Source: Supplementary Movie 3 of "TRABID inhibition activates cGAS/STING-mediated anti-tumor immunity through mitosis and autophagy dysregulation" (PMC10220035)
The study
The authors remove or inhibit TRABID (gene Zranb1), an enzyme that takes K29- and K33-linked ubiquitin chains off proteins, in mouse and human cells, and test what it does in cell division, autophagy, innate immune signalling and tumours.

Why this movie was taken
It is one of the time-lapse recordings of mitosis in immortalised mouse embryonic fibroblasts (MEFs), compared with a control MEF movie. These are Trabid knockout MEFs: Zranb1 flox/flox cells infected with adenovirus carrying Cre. Single panel: phase contrast in grey, with H2B-mCherry in red marking the chromosomes. Widefield inverted microscope, 20x objective, one image every 2 min, played at 5 frames per second; 132 frames. The printed numbers (phase and mCherry channels) run from -9 to 252, which fits minutes at this interval; what time zero marks is not stated for the movie. No scale bar is shown.

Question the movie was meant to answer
How does a cell lacking Trabid go through mitosis, and how do its chromosomes behave as it divides?

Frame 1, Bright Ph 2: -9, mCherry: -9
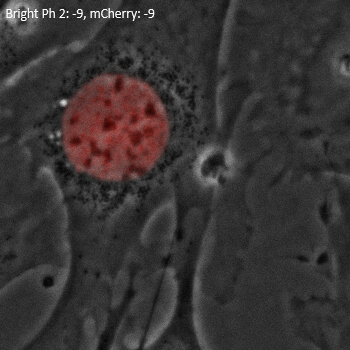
This fibroblast is still in interphase or only at the threshold of mitosis. H2B-mCherry, a tagged core histone, fills one large, smooth-edged nucleus, so the chromatin is still enclosed and has not condensed into separate chromosomes. The dark spots across the nucleus come mainly from the phase image, with H2B only slightly weaker over them, so they are phase-dense bodies, probably mostly nucleoli; their persistence argues against advanced prophase. The large, round nucleus would suit a cell in G2 with replicated DNA, or one with extra chromosome sets, but a single frame cannot tell these apart. The cell remains spread and attached among its neighbours, with phase-dark granules, probably mitochondria and lysosomes, crowded around the nucleus and thin, organelle-poor cytoplasm beyond.

Normally such a cell condenses its chromosomes, rounds up, breaks down its nuclear envelope and builds a spindle that captures sister kinetochores. The spindle checkpoint delays anaphase until the kinetochores are attached; the sisters then separate and an actomyosin ring divides the cytoplasm. Ubiquitin drives many of these steps, classically through K11- and K48-linked chains that mark cyclin B and securin for destruction. This cell lacks Trabid, which trims K29 and K33 chains, so the movie tests whether chromosome alignment, segregation and cytokinesis withstand that loss.

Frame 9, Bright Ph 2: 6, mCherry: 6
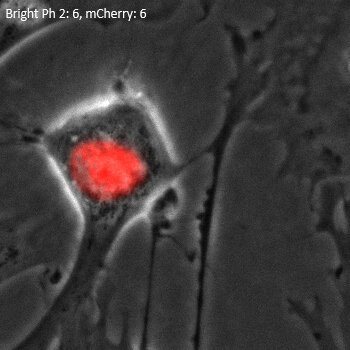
The cell has committed to mitosis: it condenses its chromosomes and then pulls in its body. Until about 4 min the nucleus stays smooth-edged and shrinks only by about a seventh, while its chromatin turns grainier and the nucleolus-like spots become fewer, as expected of prophase condensation and nucleolar disassembly. Within the next recorded step the H2B-mCherry mass loses that sharp outline and packs into about half the area. Its total signal hardly changes, so its brightening reports denser, thicker chromatin rather than new histone. Nuclear envelope breakdown has probably occurred, placing the cell in early prometaphase, with chromosomes clumped and no metaphase plate yet.

The cytoplasm retracts to a thicker, bright-edged, angular body still tethered at its corners, and the chromatin is carried about half a nuclear width toward the broad arm that is still attached. In other cells CDK1 loosens focal adhesions while RhoA-driven myosin stiffens the cortex. The surroundings show no matching jump, so the contraction itself is this fast rather than being an effect of missing images. This cell can evidently enter mitosis without Trabid; alignment and segregation remain untested.

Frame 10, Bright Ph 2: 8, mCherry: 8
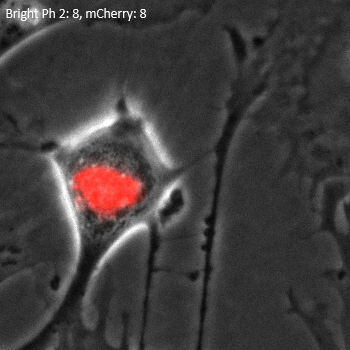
The chromosomes are gathering into a tighter prometaphase mass while the cell keeps pulling in its body. The H2B-mCherry area shrinks by roughly a fifth, and its mottled oval becomes a more uniform, angular clump with a faint patch at one edge, perhaps a chromosome lying apart or out of focus. The still-oval outline at 6 min suggests the earlier note may have placed nuclear envelope breakdown slightly too early; the angular shape now is stronger evidence for it, though no envelope marker confirms this. Without that boundary, spindle microtubules can reach kinetochores, and dynein and actomyosin forces known from other cells may help draw chromosomes inward. No plate has formed.

The margins retract further, leaving thin tethers with dark knots at the corners, probably retraction fibres anchored at old adhesions. In other cells such fibres help orient the spindle. A broad basal arm remains, so rounding is incomplete. Nothing yet reveals a defect from Trabid loss.

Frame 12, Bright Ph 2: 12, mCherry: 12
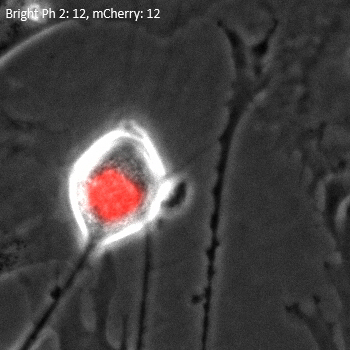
The cell is completing most of its mitotic rounding while its chromosomes remain in prometaphase. The body draws up from an angular, tethered shape into a thick, compact one, and its intensified phase halo fits a taller cell with steeper sides. The corner tethers shorten, thin or disappear, and the broad basal arm empties into a narrow process, so cytoplasm is moving into the body faster than the last adhesions let go. In other cells osmotic pressure pushing against a contractile actomyosin cortex drives this rounding, giving the spindle room to assemble.

The H2B-mCherry mass goes from a wide, angular clump to a nearly equidimensional one, only modestly smaller, so most compaction had already happened. Spindle forces are probably now shuffling chromosomes, but no plate appears. A plate viewed face-on could look similarly broad, so alignment cannot be excluded. The patch at its edge is now only a diffuse fringe, possibly out-of-focus chromatin, which weakens the case for a separate chromosome. Rounding proceeds without Trabid.

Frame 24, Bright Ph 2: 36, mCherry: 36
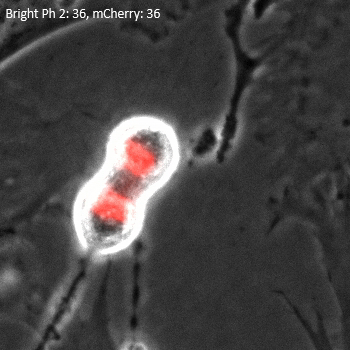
The cell has aligned its chromosomes, separated them and begun to divide its body, but its sister masses are still joined by chromatin. By about 20 min the H2B-mCherry mass narrows into a band, and by 24-28 min it is a plate across the cell's long axis, so metaphase is reached. The gradual narrowing favours chromosome congression, though spindle rotation could contribute.

At 32 min the chromatin widens along the spindle axis and pales in the middle, which suggests sisters just parting. Two masses are distinct by 34 min, and by 36 min they lie apart in an elongated cell with a furrow between them. APC/C has probably marked securin and cyclin B for destruction, freeing separase and lowering CDK1 activity, while midzone signals activate RhoA and myosin at the equator.

Anaphase begins roughly 25 min after apparent envelope breakdown, giving no sign of a prolonged checkpoint arrest. At 36 min H2B signal runs unbroken across the midzone from one mass to the other, whereas the study's control MEF has an almost empty midzone at the same separation. This is most likely a chromatin bridge, perhaps several threads blurred together in widefield, although a lagging chromosome within it is possible. Abscission remains untested.

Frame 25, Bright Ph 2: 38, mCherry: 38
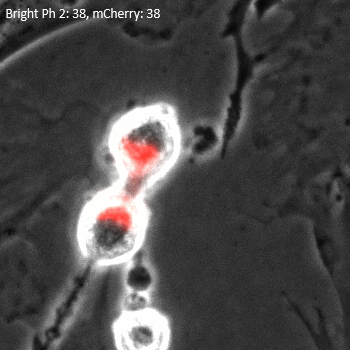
The cell is driving its cleavage furrow deep while chromatin still lies in its path. In 2 min the broad waist becomes a narrow neck between two rounded daughters, as expected of an actomyosin ring closing where midzone signals keep RhoA active. The H2B-mCherry masses move roughly a quarter farther apart, probably through spindle elongation and the daughters pulling away from each other.

The chromatin bridge persists and is squeezed thinner. One mass tapers into the neck, weaker H2B signal continues through it, and a brighter spot sits at its far end, near the other mass. The phase halo partly masks the last stretch, so the bridge could already be parting there, and the spot could be a lagging chromosome. Both masses also sit on the furrow side of their daughters, with dark, organelle-rich cytoplasm poleward; the study's control MEF shows the same arrangement, so this position alone is no sign of a tether. Unresolved sister DNA or faulty kinetochore attachment could cause the bridge; one cell cannot tie it to Trabid loss. The neck remains open, so abscission is still untested.

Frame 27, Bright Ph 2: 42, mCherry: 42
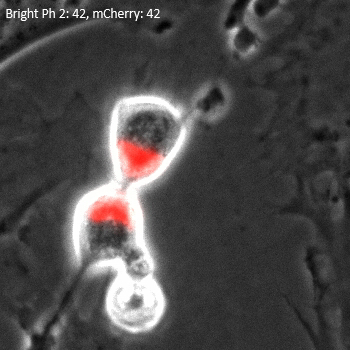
The cell has nearly finished closing its cleavage furrow, and the chromatin bridge has faded to a trace. Most of the closure happens by 40 min, when the neck becomes a thin stalk. In other cells the ring stalls there on packed midzone microtubules, which become the midbody. The daughters remain connected, so abscission has not been shown.

H2B-mCherry persists only weakly at the stalk, and the larger mass points into it as a wedge with a paler skirt. The bridge has therefore thinned, broken or begun to be drawn into that daughter; the bright halo at the stalk prevents a choice. Both masses stay beside the furrow and sit slightly closer together than at 38 min. The study's control MEF also draws its masses slightly together after furrowing, so this probably reflects daughters changing shape rather than a tether.

By 42 min both daughters lose their roundness, a first sign of mitotic exit and re-adhesion. Beaded material beside one daughter is drawn against it, bringing along a round body without visible H2B that came from outside the view; its origin is unclear.

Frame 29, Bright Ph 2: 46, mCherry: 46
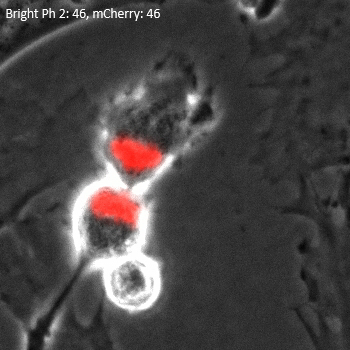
The daughters are leaving mitosis, and one is re-spreading well ahead of its sister. Its polar margin breaks into ruffles at 44 min and by 46 min is a thin, irregular lamella with most of the phase halo gone, reaching the dark knot it was tethered to. In other cells, falling CDK1 activity restores adhesions, and Rac and Arp2/3 drive polar protrusion away from the RhoA-rich furrow. The sister stays rounded beside the H2B-free body, which is now pulled directly against it; this body is nearly as wide as the daughter and arrived from outside the view, so it is probably a rounded or dying unlabelled cell, or a large cell fragment, rather than part of this division.

The H2B-mCherry wedge loses its paler skirt and becomes a compact, rounded mass with a chromatin-poor gap before the neck; its sister mass broadens. Both fit telophase, with nuclear reassembly probably beginning. The stalk trace is no longer evident, so the bridge has probably broken or been drawn in, though a thin strand could remain. This weakens the idea of a persistent tether. The masses still stay near the furrow, and the daughters remain joined.

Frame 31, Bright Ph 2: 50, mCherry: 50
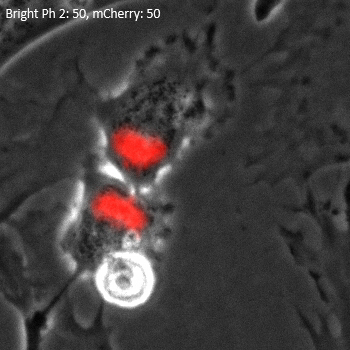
The second daughter now joins its sister in mitotic exit and catches up fast. Most of its rounding is lost by 48 min, when its phase halo breaks up as the body flattens, and by 50 min a ruffled margin dotted with dark spots extends from its side near the neck. Its sister's lamella keeps advancing at the polar edge, so both have rebuilt adhesion and protrusion machinery within minutes of each other.

The H2B-mCherry masses stay compact but grow slightly, and one is now indented on its polar side. In other cells telophase nuclei often curve around the centrosome, so this shape need not mean missegregation. They move modestly apart, with no visible chromatin between them, further weakening a lasting tether. A small H2B tip on the second mass could be an uneven nuclear edge.

The H2B-free body stays round and bright as the daughter spreads against it, as expected of a separate rounded cell or large fragment. The daughters still meet at a narrow neck, so abscission is unresolved.

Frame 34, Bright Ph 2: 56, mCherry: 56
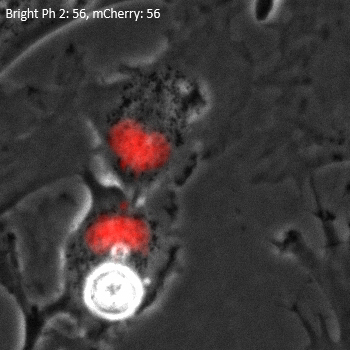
The second daughter is rebuilding its nucleus but leaving a little chromatin outside it, probably a micronucleus in the making. A small H2B-mCherry bump stands out on the neck-facing side of its chromatin at 54 min and is a separate dot by 56 min. The dot stays near the neck while the main nucleus moves away, so it may already have been separate but hidden by overlap. Its position matches the trailing chromatin of anaphase, so the idea at 46 min that all of this was drawn in now looks doubtful. It could be a lagging chromosome, a fragment or a remnant of a bridge; one cell cannot tie it to Trabid loss.

Both main nuclei swell and their H2B signal turns dimmer and grainier, as expected when chromatin decondenses and a rebuilt envelope resumes import. The second nucleus also curves around a small ring-like body on its polar side, which may be denting it. Both daughters keep flattening, with fading halos beside the neck, but abscission remains unresolved.

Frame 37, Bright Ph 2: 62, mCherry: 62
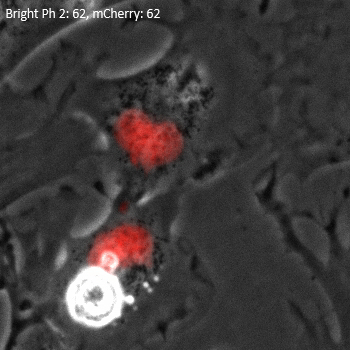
The daughters are rebuilding interphase nuclei and flattening further, while the stray chromatin is left behind near the neck. Both H2B-mCherry masses grow, dim and become more mottled, as expected from decondensation and nuclear import. They also move apart, but the separate dot hardly shifts, so its gap from the second nucleus widens. That makes a connection to this nucleus less likely, and the dot may lie in the intercellular bridge rather than in the daughter. The first nucleus still has a small point facing it, but no strand is visible. In other cells, chromatin trapped in the bridge can keep Aurora B active and delay abscission, which remains unresolved here.

The ring-like body now overlaps the second nucleus, while the concavity persists beside it, filled with dark organelles. This weakens the earlier denting idea and favours a centrosome-organised region. This daughter's margin spreads outward and loses its halo by 62 min. Small refractile beads appear beside the H2B-free body, perhaps vesicles or shed fragments.

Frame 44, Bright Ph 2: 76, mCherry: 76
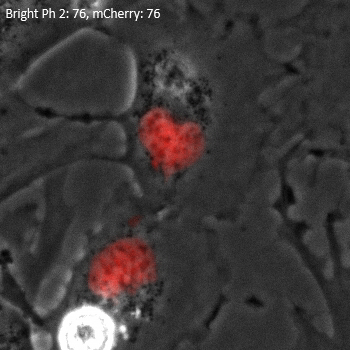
The daughters continue into G1-like reorganisation, and the stray chromatin is probably becoming a micronucleus of the second daughter. The H2B-mCherry dot stops lagging: it keeps a roughly constant gap from the second nucleus while falling farther from the first. This weakens the idea at 62 min that it lies in the bridge, although a bridge remnant drawn along with this daughter remains possible. It also dims and elongates, from decondensation or perhaps a change in focus.

The second nucleus grows most and fills out its concavity by about 72 min, probably as import and chromatin decondensation expand it. Coarse dark patches in both nuclei may be reforming nucleoli. The first nucleus keeps its notch facing the clustered organelles, fitting a centrosome-organised region, and still carries a small point toward the neck.

The ring-like body slides off the second nucleus as the H2B-free body moves poleward, so these two may be associated. Daughter borders blur as the cells flatten, leaving abscission unresolved.

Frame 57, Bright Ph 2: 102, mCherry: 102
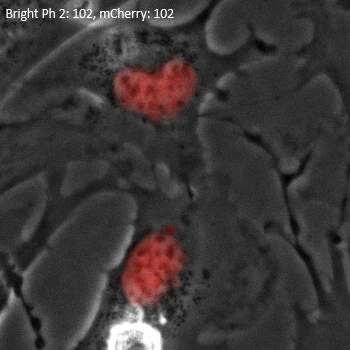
The second daughter carries its stray chromatin close to its main nucleus, making a micronucleus more likely than a bridge remnant. The gap between the H2B-mCherry dot and this nucleus widens until about 84 min, closes abruptly by 90 min, reopens a little at 94-98 min and closes again by 100 min, so the dot moves against the nucleus rather than being fixed to it. It also becomes rounder and brighter, which may mean rotation or refocusing rather than recondensation. Contact in a widefield image does not show reincorporation, and no marker tells whether it has its own envelope. From about 88 min a small H2B bud also stands out on the organelle-facing edge of the same nucleus, away from the old neck.

Both main nuclei keep reorganising, with discrete phase-dark spots now clearer, probably small nucleoli re-forming. The first nucleus broadens while keeping its notch, its organelles spread into a wide cap, and its neck-facing point shrinks to a bump. The second becomes an oval beside an enlarging, apparently cell-free gap, perhaps shaped by the retracting margin and cytoskeleton.

The nuclei move about a third farther apart as the daughters migrate. No connecting chromatin is visible, but abscission remains unresolved.

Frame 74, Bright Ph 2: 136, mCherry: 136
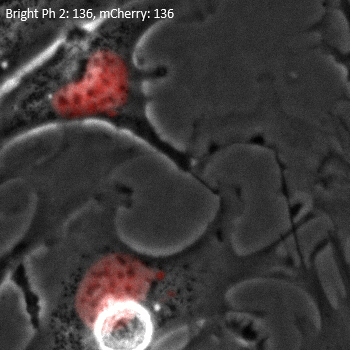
The daughters are reshaping as separate-looking migrating cells, and the first polarises. Its margins draw back until, by about 124 min, its neck-facing cytoplasm is a narrow trailing process between widening, apparently cell-free gaps. In other fibroblasts RhoA-myosin contraction pulls in such tails. Its nucleus bends deeper around the organelle cluster, fitting a nucleus pressed into a narrower cell by its cytoskeleton, and keeps a small H2B bud where its neck-facing point was. A broad gap now lies between the daughters, which favours separation, but a thin bridge could follow the process, so abscission is unproven.

The second nucleus becomes rounder, larger and dimmer while the first keeps its brightness, so this is flattening and expansion as its cell spreads rather than bleaching. It now tapers toward the H2B-mCherry dot, so a chromatin connection or nuclear bleb is again possible beside a micronucleus. The bud on its organelle-facing edge comes away as a second, fainter H2B spot by 112-114 min; because it budded from the side away from the old neck, it is probably not a piece of the bridge. Some nuclear buds have been proposed to become micronuclei during interphase [PMC2851613]. The H2B-free body is squeezed into a lens beside this nucleus until 128 min, then rounds up and slides over it, as a soft separate cell or fragment would.

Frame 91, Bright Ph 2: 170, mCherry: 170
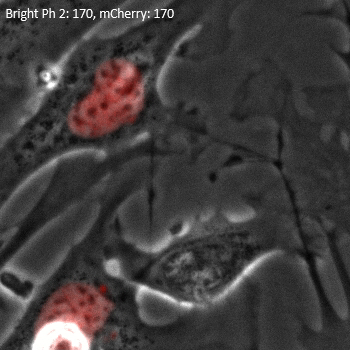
The second daughter now most likely carries a micronucleus. Its H2B-mCherry dot stays compact and round and keeps its place beside the nucleus as they move together, while the nuclear taper at whose tip it sat at 136 min slides past it and becomes a blunt corner pointing elsewhere. That weakens the idea of a bleb or chromatin link, although a hidden strand remains possible. The dot looks denser than the pale main nucleus; in other cells micronuclei often import poorly and stay condensed. The fainter H2B spot also travels with this cell, supporting a second fragment in its cytoplasm, and the H2B-free body still rides over the nucleus.

The first daughter's nucleus broadens and its deep bend becomes a shallow notch, so the indentation reflects reversible pressure rather than fixed damage. A long phase-dark groove crosses its bent lobe at about 144-160 min and has shortened by 170 min, perhaps a transient fold, while its smaller dark spots become rounder, probably maturing nucleoli. Its neck-facing H2B bud persists.

From about 148 min, a granular neighbour without visible H2B-mCherry crawls in and partly fills the space between the daughters, displacing thin cell processes. Its passage favours separated daughters, but it could cross a fine bridge, so abscission remains unproven.

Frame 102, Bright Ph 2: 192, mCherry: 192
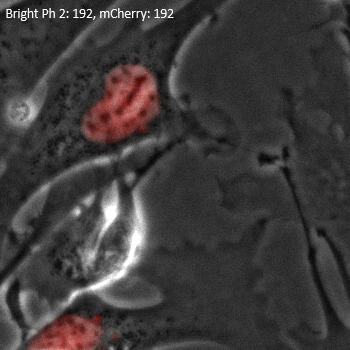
The neighbour lacking visible H2B-mCherry now pushes farther between the daughters in an uneven crawling cycle. Its long outer end pulls in abruptly between about 178 and 182 min, leaving a compact body with a stronger halo. By 192 min its granular cytoplasm has advanced across a thin cell process, with a bright cleft where they overlap. In other fibroblasts, myosin contraction and adhesion release let the rear snap forward, while actin drives the front. The process survives this crossing, so the neighbour's passage is weaker evidence for abscission than I suggested.

The second daughter still carries the compact H2B dot at its nuclear edge as it moves toward the edge of view, further supporting a micronucleus; the fainter spot also travels along. The first daughter's nucleus keeps its shallow notch, and a long phase-dark groove, like the one seen around 150 min, re-forms across it by about 186 min. H2B is only slightly weaker along it, so it is probably an envelope fold or a row of nucleoli rather than a gap in the chromatin. Neither daughter visibly dies or re-enters mitosis, so the stray chromatin has had no obvious immediate consequence.

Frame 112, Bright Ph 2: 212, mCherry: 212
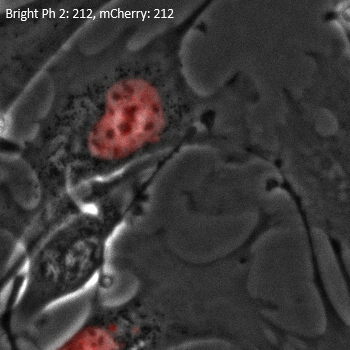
The first daughter and the unlabelled neighbour spread toward each other, closing much of the gap between them. The neighbour first rounds up, with a convex edge and thick halo at 196-198 min, then flattens from about 202 min. Its margin becomes concave between corner attachments, as expected of a contractile cell re-forming adhesions and pulling against them. The first daughter's granular cytoplasm advances to meet it by 212 min, leaving only slivers of the crescent-shaped gap, probably through actin-driven protrusion.

In the first daughter's nucleus, the long phase-dark groove has shortened by about 200 min into two joined blobs, which still touch as an angular patch at 212 min. A relaxing envelope fold or nucleoli drawn together could both give this. The small H2B bud on its former neck side remains.

The second daughter's nucleus slides farther out of view, and both H2B-mCherry spots travel with it. The brighter one now stands slightly clear of the nucleus, again supporting a micronucleus rather than a bleb. Abscission remains unproven.

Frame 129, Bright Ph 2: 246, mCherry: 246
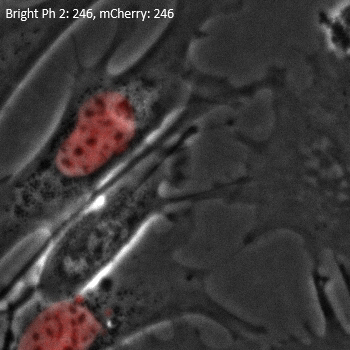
The first daughter and its unlabelled neighbour elongate side by side, so the space between them becomes straight, narrow clefts. By 230 min their facing margins already run nearly parallel, and by 246 min both cells are spindle-shaped. In other fibroblast cultures, contact at protruding edges and contractile stress fibres align neighbours this way. The first daughter's outer margins draw in, its organelles gather toward both ends, and its nucleus becomes a longer oval along the cell axis, as expected of a nucleus squeezed by side-on cytoskeletal tension.

Before it lengthens, the angular dark patch in this nucleus widens at about 224-232 min and shifts to the nuclear edge beside the gathering organelles, with a bright rim, then shrinks. This restores the idea of a temporary fold or dent in the envelope, while the small round spots elsewhere stay put and fit nucleoli.

The second daughter reverses its drift and crawls back toward the neighbour, closing the gap between them mostly from 230 to 240 min. Both H2B-mCherry spots travel with it. The brighter one again touches the nuclear edge, which fits a micronucleus shifting beside its nucleus but cannot exclude a link. Both daughters remain in interphase without visible death; abscission remains unproven.

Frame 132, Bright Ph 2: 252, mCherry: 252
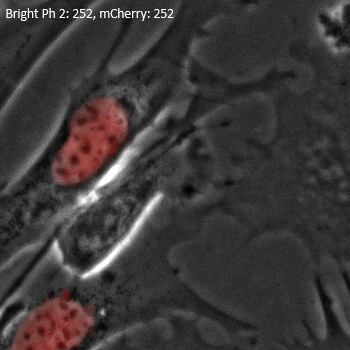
The unlabelled neighbour pulls its rear away from the second daughter and shifts its body in the opposite direction. At 246 min that end still reaches the daughter's nuclear region; by 252 min it has become a short, sharp-cornered edge with a gap beyond it, mostly after 248 min. The cell thickens, and dark ruffles spread at its far end, as expected of myosin-driven rear release with actin-driven protrusion ahead. Contact with the daughter may have triggered this, as in contact inhibition of locomotion, but an ordinary crawling cycle would look the same.

The second daughter keeps both H2B-mCherry spots. The brighter stays at the nuclear edge, while the fainter moves up against it, without evidence of fusion.

So this Trabid-deficient cell aligned its chromosomes and divided without obvious mitotic delay, but joined its separating masses by a probable chromatin bridge and left a probable micronucleus. Both daughters remain in interphase about 3.7 hours after anaphase onset. Abscission is unproven, and attributing the error to Trabid loss needs many cells of both genotypes.

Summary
Mitosis packs replicated chromosomes, gathers them on a spindle, parts the sisters and divides the cytoplasm. This Trabid-deficient fibroblast starts spread, with one large smooth nucleus (-9 min). Its chromatin condenses abruptly by 6 min, probably with envelope breakdown by 6-8 min, and its body rounds by 12 min. The chromosomes reach a plate at 24-28 min, begin parting around 32 min and lie apart at 36 min, with H2B-mCherry running unbroken between them: most likely a chromatin bridge. The furrow squeezes it at 38 min and only a trace is left in the thin stalk at 42 min. The daughters re-spread from about 44 min, and their nuclei swell and decondense. A separate H2B dot stands beside the second nucleus at 56 min, first touches it by 90 min and then travels with it, most likely as a micronucleus. A fainter spot buds from the same nucleus and is separate by 112-114 min. The first nucleus keeps a small H2B bud on its former neck side for most of the movie. Both daughters migrate in interphase until 252 min, about 3.7 hours after anaphase onset, without visible death. Abscission is never demonstrated.

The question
The movie answers partly. This cell aligns its chromosomes and enters anaphase roughly 25 minutes after apparent envelope breakdown, much like the study's control MEF, so it shows no checkpoint arrest. Segregation is faulty: at the same separation the control's midzone is almost empty of H2B, while here it is filled, and the control daughters show no stray H2B dot and have round nuclei. The dot could be a piece of the bridge, a lagging chromosome or a fragment; the halo and 2 min sampling hide the link. In HeLa cells under replication stress, micronuclei came from both bridges and lagging chromatids (PMC2851613). A second Trabid-deficient MEF errs differently, sending nearly all its chromatin to one side. These single cells cannot show that Trabid loss caused the errors; that needs counts of many cells and rescue with active and catalytically dead Trabid.

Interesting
1. The second daughter's bright dot remains compact and looks denser than its nucleus (170, 252 min). It arose on the neck side, whereas the fainter spot budded from the organelle side. They may be two chromatin bodies of different origin. I am confident of the timing, less of the origin. Lamin B1, centromere and cGAS staining after confocal tracking could test this.

2. The chromatin masses part less far than in the control: their greatest separation before re-spreading is about 0.7 of the control's. Linked DNA might hold them back, or this cell may simply be shaped differently. Their position beside the furrow is shared with the control and is not evidence. Tubulin and PICH imaging, with laser cutting of the link, could decide.

3. The first daughter's nucleus bends around clustered organelles (136 min), relaxes to a shallow notch (170 min), and repeatedly forms a dark groove or patch (144-160, 186-198, 224-242 min), while the control daughters' nuclei stay round. The reversals are clear; cytoskeletal pressure on a pliable envelope is a guess. Centrosome and lamin labels, with myosin or microtubule inhibition, would test it.

